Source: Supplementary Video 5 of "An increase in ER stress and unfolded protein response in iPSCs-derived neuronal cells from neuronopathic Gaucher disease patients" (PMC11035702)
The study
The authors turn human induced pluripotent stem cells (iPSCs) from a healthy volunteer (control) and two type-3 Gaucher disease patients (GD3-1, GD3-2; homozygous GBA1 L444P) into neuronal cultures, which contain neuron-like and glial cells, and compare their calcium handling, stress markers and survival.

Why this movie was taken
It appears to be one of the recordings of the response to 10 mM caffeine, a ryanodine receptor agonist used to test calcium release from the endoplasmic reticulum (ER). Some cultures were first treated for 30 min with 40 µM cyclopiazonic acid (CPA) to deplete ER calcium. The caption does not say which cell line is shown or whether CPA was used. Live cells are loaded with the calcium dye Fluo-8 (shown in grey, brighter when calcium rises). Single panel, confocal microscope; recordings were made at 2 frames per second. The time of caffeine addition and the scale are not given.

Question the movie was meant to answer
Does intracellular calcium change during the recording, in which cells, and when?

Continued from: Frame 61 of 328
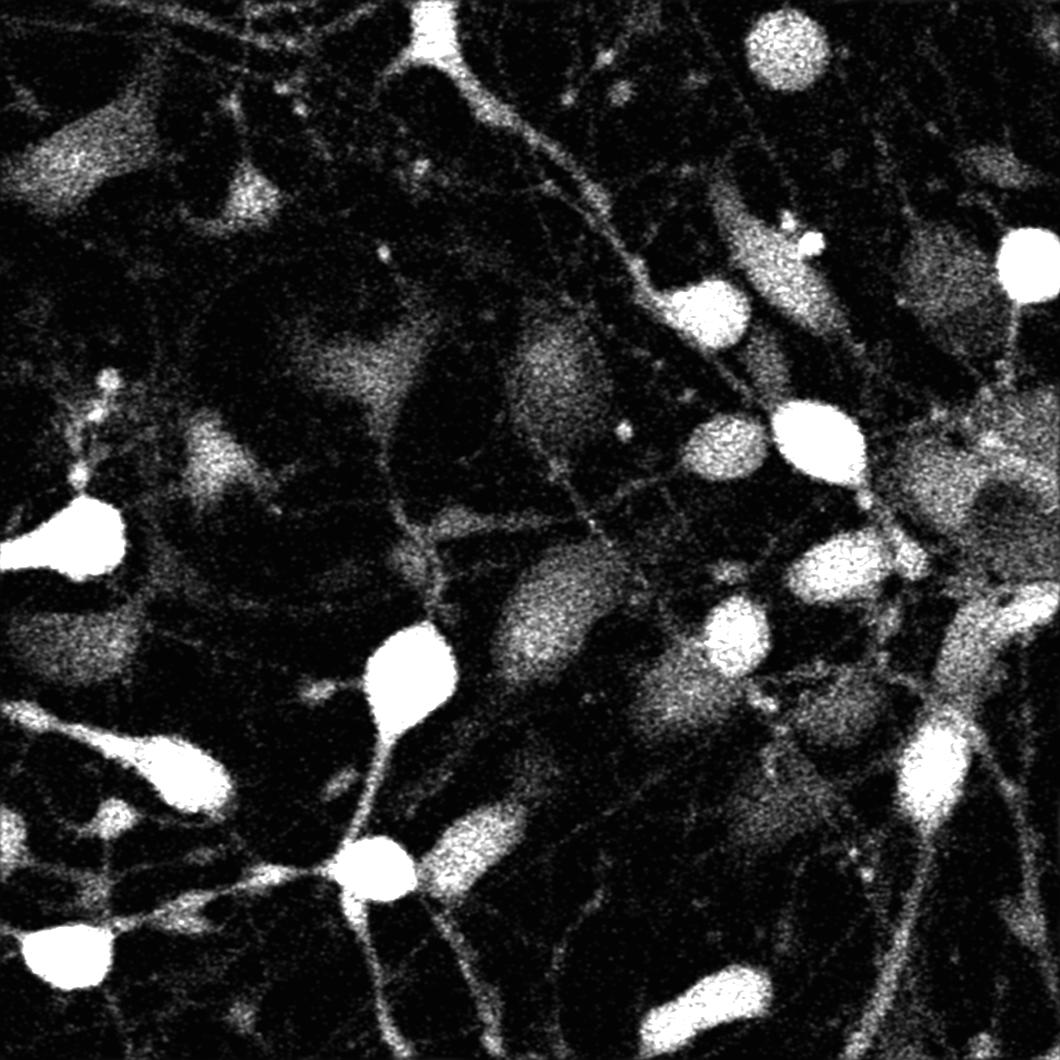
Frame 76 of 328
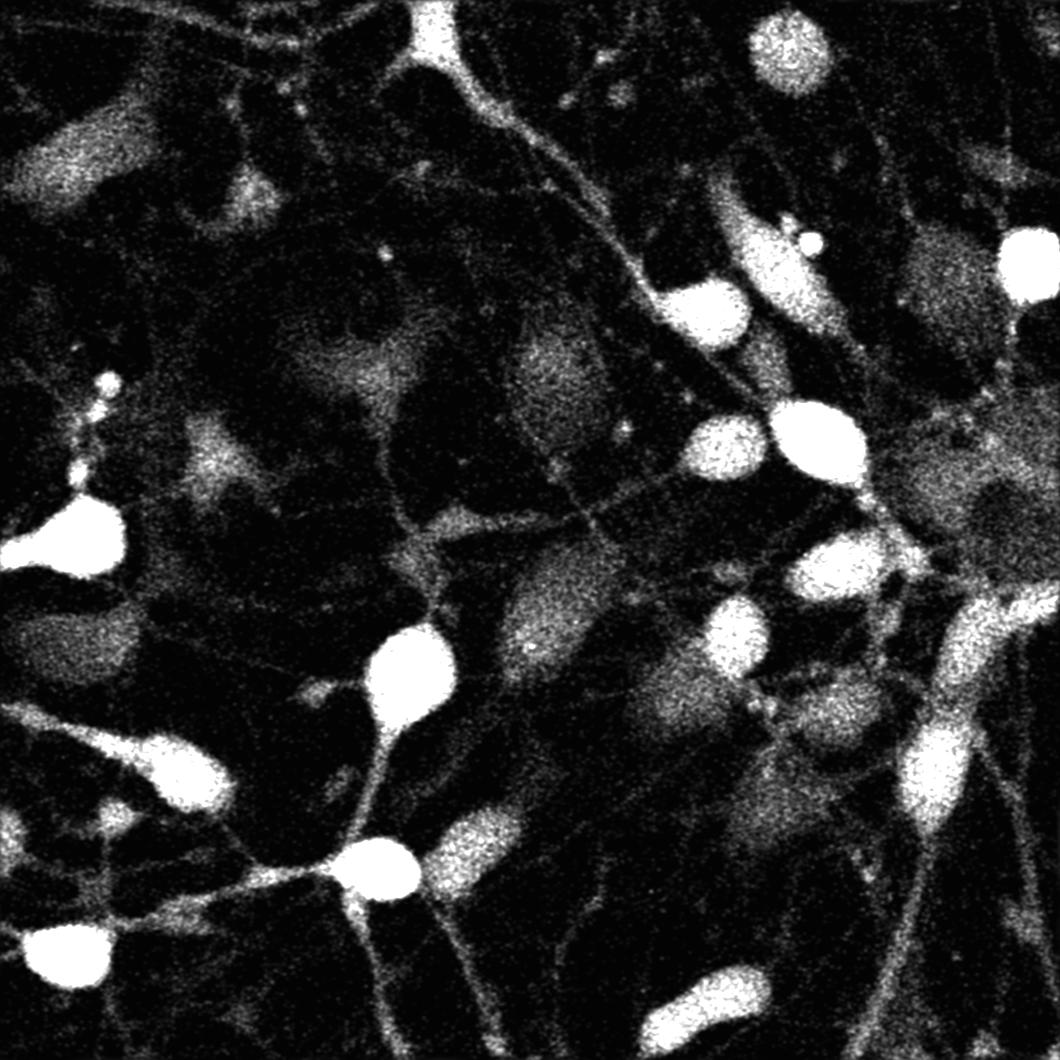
The last delayed neuron-like cells are still accumulating calcium, while the flatter responders and a few neuron-like cells drift back down, so the culture as a whole has just passed its peak. Over 7.5 s, the oval soma left of the central spindle climbs to near saturation. The round soma beside the top-edge cell's long process also tops out, and the upper spindle cell and the curved cell below the broad, probably glial one keep brightening. These smooth rises lack discrete spikes, so they fit sustained release or entry outpacing SERCA and plasma-membrane pumps better than separate action-potential bursts.

The broad cell has now lost more than half of its rise, and the small star-shaped and three-armed cells more than a third of theirs. Opposite trends in adjacent cells argue against focus or bleaching as the sole cause; faster clearance or an emptied ER store could explain the decline. The bottom rod and the oval cell touching the first responder also begin to clear, while the club-shaped cell barely changes.

The earliest responders remain saturated, but the lower-left cell has its tapered spindle outline and continuous processes back, and the central soma continues to lengthen.

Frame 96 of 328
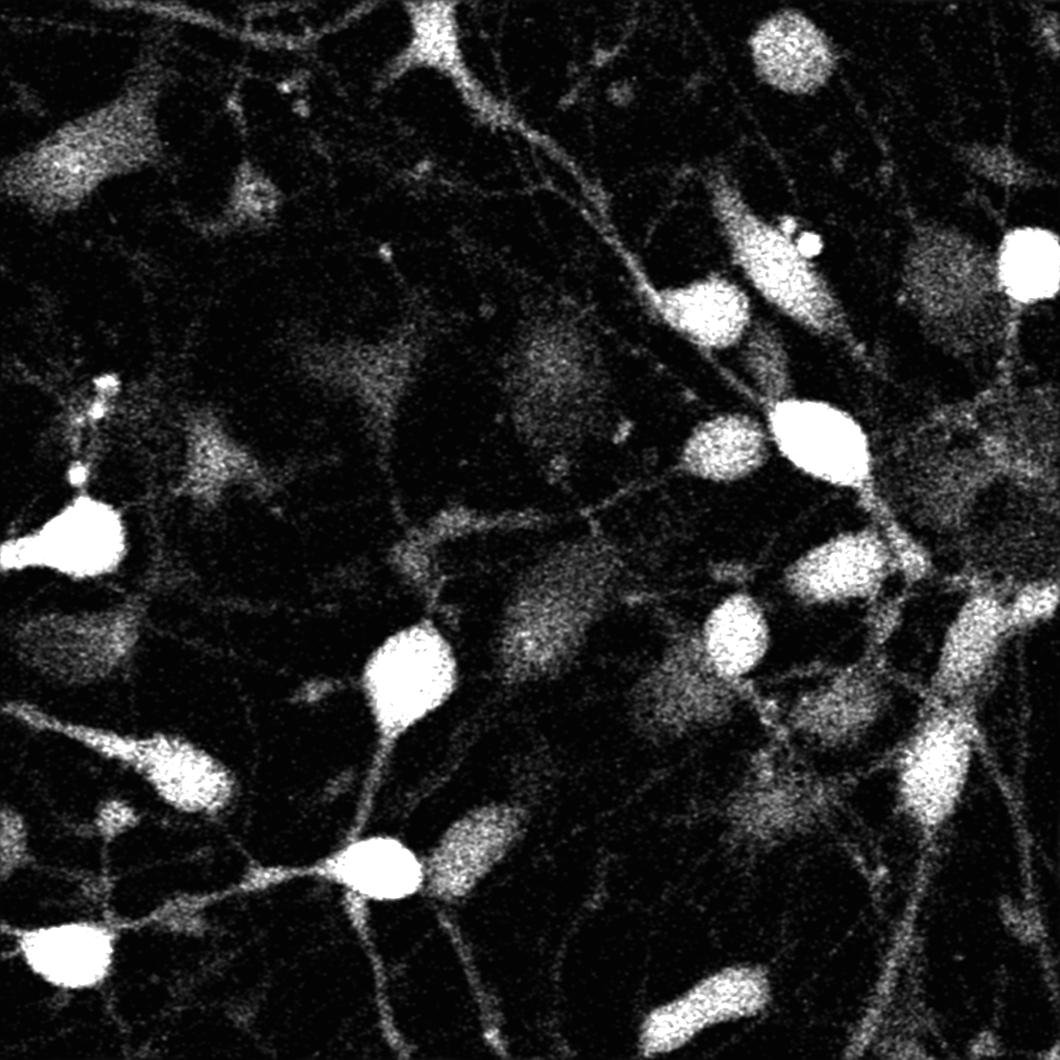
The culture has moved from recruitment into a slow, partial recovery: no new cell clearly raises calcium over these 10 s, and many neuron-like cells that responded in the middle or late phase start to decline together. The club-shaped cell, the bottom rod, the top-edge cell, the spindle cell below the broad, probably glial one and the oval somata near the centre right all dim gradually. The teardrop soma just begins to drop out of saturation. The broad cell falls almost back to its starting level.

The upper-left oblong cell and the round cell at the top hold nearly steady, so bleaching or focus drift alone fits poorly. If caffeine is still present and keeping ryanodine receptors open, the ER would refill poorly. Calcium would then fall as release wanes and plasma-membrane pumps and Na⁺/Ca²⁺ exchange expel it, perhaps with mitochondrial uptake.

The central spindle and lower-left first responders stay saturated although their elongated outlines have largely returned. Sustained entry or failing extrusion could explain this, but clipping may hide a decline.

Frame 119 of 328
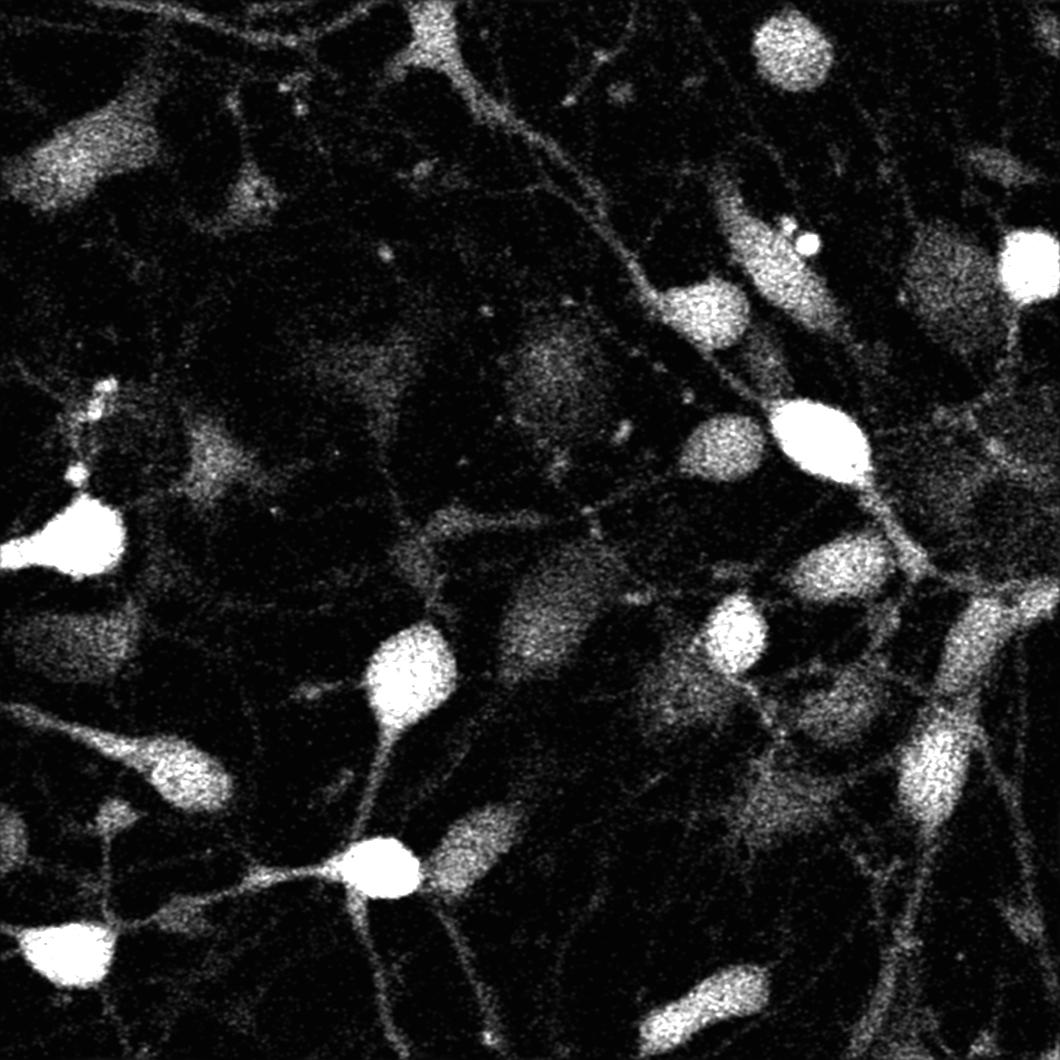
Calcium clearance continues slowly across the culture, with no new recruits and no second spikes over these 11.5 s. About a quarter of the teardrop soma has now dropped out of saturation, and the dome-shaped cell and the right-edge round cell show the first hints of following, so even strong responders can lower their calcium. The oval somata beside and below the central spindle, the round soma above it, the top-edge cell, the upper spindle and the club-shaped cell dim clearly, while the three-armed cell keeps only about a fifth of its rise.

A smooth fall without oscillations fits waning ER release or calcium entry, with pumps and exchangers slowly gaining ground. Several dim cells that never responded stay nearly level, so bleaching alone probably doesn't explain it, though it could contribute.

The central spindle, the left-edge flask-shaped cell and the lower-left first responder remain saturated, so their recovery is delayed or hidden by clipping. The central spindle's soma and lower process both look slimmer, which fits continued relief of the earlier swelling and need not mean that its calcium has fallen.

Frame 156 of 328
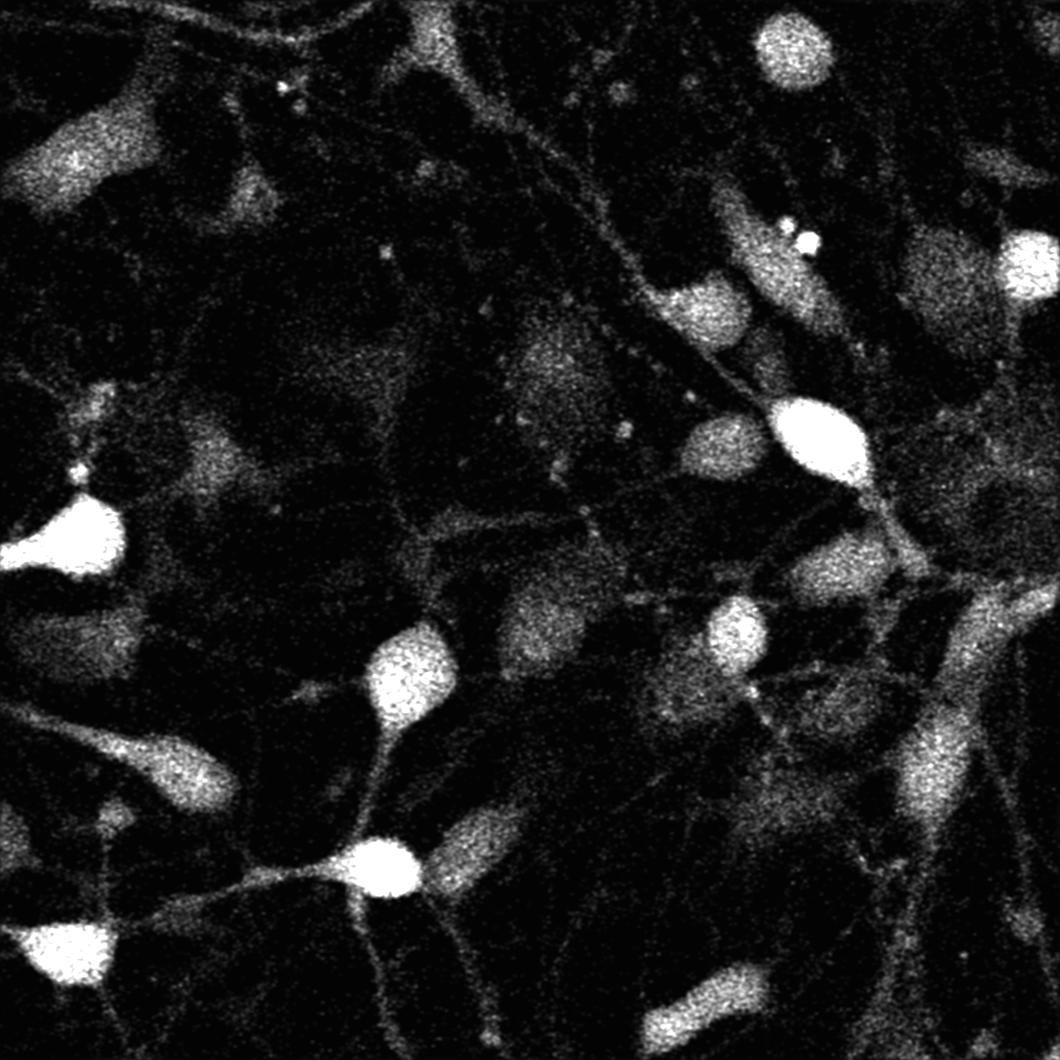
The culture keeps clearing calcium over these 18.5 s, and one of the first responders now visibly joins in. More than half of the right-edge round soma drops out of saturation, so its extrusion machinery still works, and clipping may have hidden an earlier decline. The dome-shaped cell starts to follow. The teardrop soma, the oval somata beside the central spindle, the upper spindle and the top-edge cell with its long process also dim; most of these unclipped cells have now lost half or more of their rise, without new recruits or clear rebounds. This fits pumps and exchangers outpacing a waning release or entry, with some bleaching possible.

The central spindle's lower process dims although its soma stays saturated; the soma is by now close to its original slender outline. Thin neurites have more membrane per volume, so they probably export calcium faster, but clipping prevents a fair comparison with the soma. The flask-shaped cell and the lower-left first responder also remain saturated, so sustained calcium load or injury there is still possible. The upper-left oblong cell and the round cell at the top change little, which argues against bleaching as the whole explanation.

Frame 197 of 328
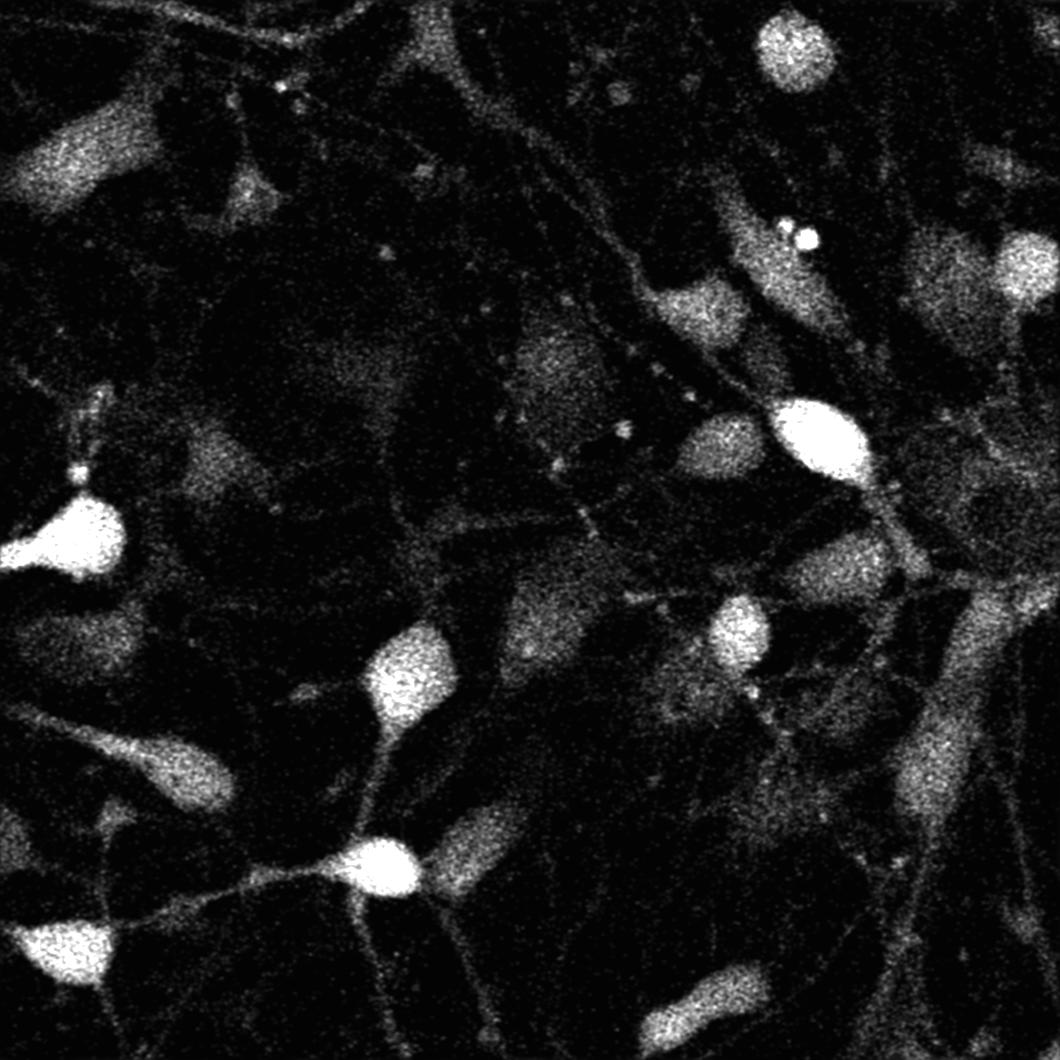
The strongest responders are now joining the clearance one by one, so their pumps and exchangers are probably still working. Over these 20.5 s the right-edge round cell falls most, from partly saturated to near its resting level, and the dome-shaped soma drops mostly below saturation. The flask-shaped cell and the margin of the lower-left first responder begin to show sub-saturated signal. This weakens the case for irreversible injury in those cells and suggests that clipping hid part of their recovery, although slow dye leakage could also lower Fluo-8.

The spindle cell below the broad, probably glial one and the oval somata near the central spindle keep dimming, with no new rises or rebounds. If caffeine remains, open ryanodine receptors would hinder ER refilling, leaving export across the plasma membrane as a likely main route.

The central spindle soma alone remains almost fully saturated, so its calcium load is either larger or less well cleared, or its dye loading is simply heavier. The broad cell's darker disc and some neurites look sharper, probably from a slight focus shift.

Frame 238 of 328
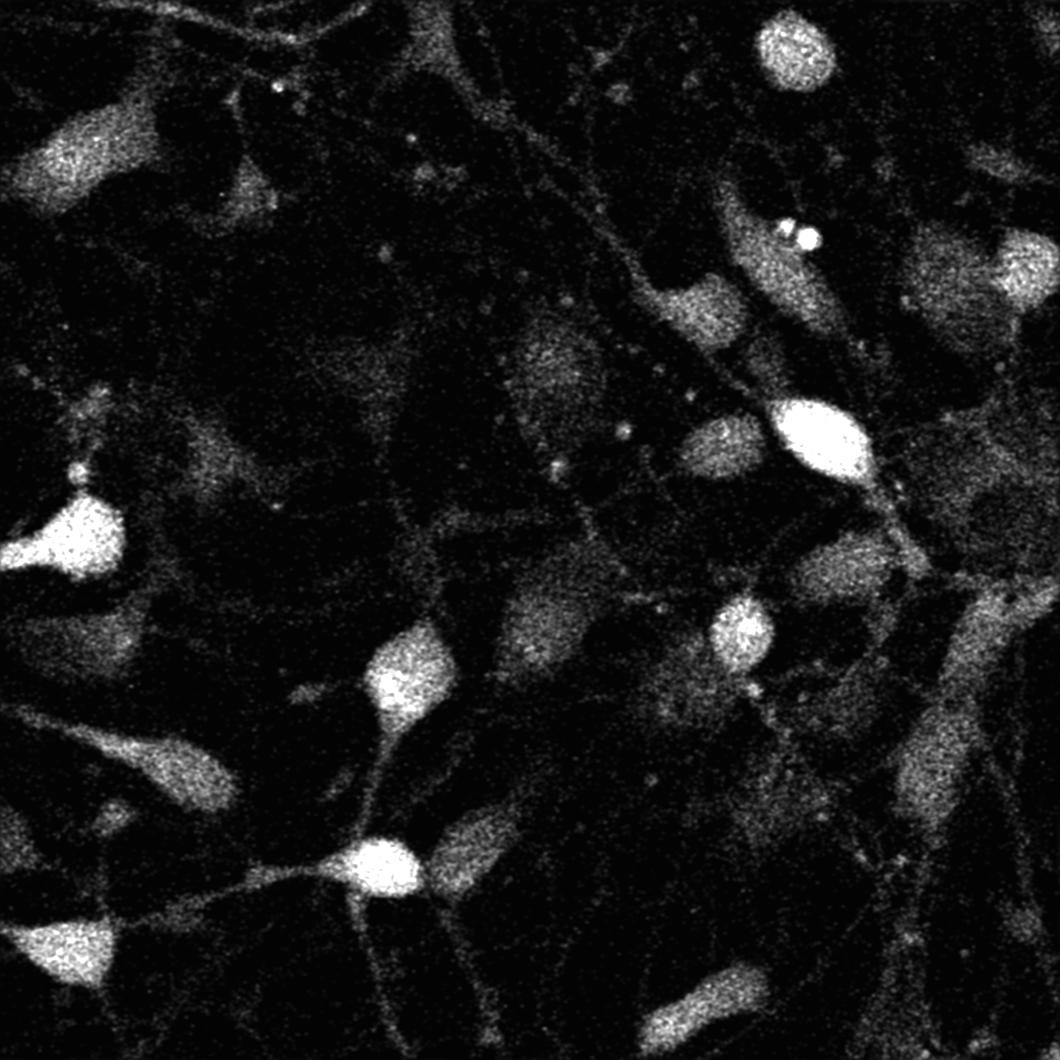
The slow recovery continues in the strong responders, while many weaker ones approach their resting signal. Over these 20.5 s the right-edge round cell, the dome-shaped soma and the teardrop soma dim substantially, and more sub-saturated signal appears in the flask-shaped cell and in the neck and margin of the lower-left first responder. The weaker neuron-like responders still fall, but in ever smaller steps, and most now keep only about a tenth to a fifth of their rise. That decelerating return fits calcium export driven by the remaining excess rather than a new, raised balance. No cell spikes again or newly joins in.

The right-edge round cell is now slightly dimmer than when it was at rest, so some dye loss, bleaching or a focus change is probably added to calcium clearance there. None of the strong responders loses its Fluo-8 abruptly, as a ruptured cell would, so their plasma membranes probably remain intact.

The central spindle soma stays saturated, while its lower process stays much dimmer. That fits a larger load or poorer clearance in the soma, but the soma also contains a thicker layer of dye.

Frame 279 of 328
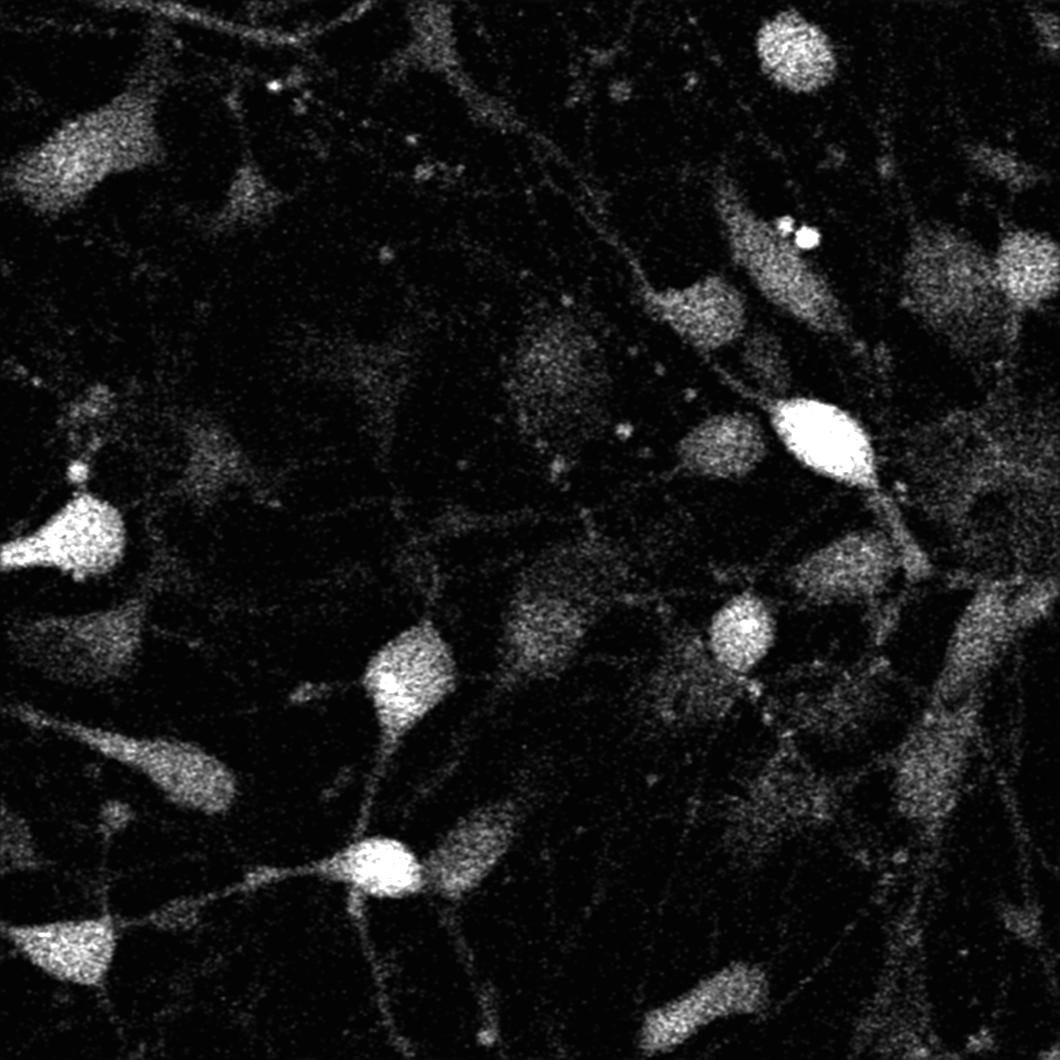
The culture is completing its recovery rather than settling on a raised level. Over 20.5 s the flask-shaped cell falls well out of saturation, the dome-shaped cell dims to about its resting signal, and the lower-left first responder keeps losing saturation from its neck and margins inward. Calcium removal is therefore still gaining in the heavily loaded cells. Most weaker responders are already close to where they started and barely change, and no cell spikes. If caffeine remains, leaky ryanodine receptors could still keep ER stores low, but they no longer hold cytosolic calcium visibly up in most cells.

The teardrop soma keeps a brighter patch near the base of its lower process, as it had before its rise. Free calcium should even out within seconds, so this is more likely thicker cytoplasm or dye trapped in organelles, which weakens my earlier reading of local release or entry there.

The central spindle remains saturated, with no abrupt dye loss, so its membrane is probably intact, but whether its calcium is falling stays hidden.

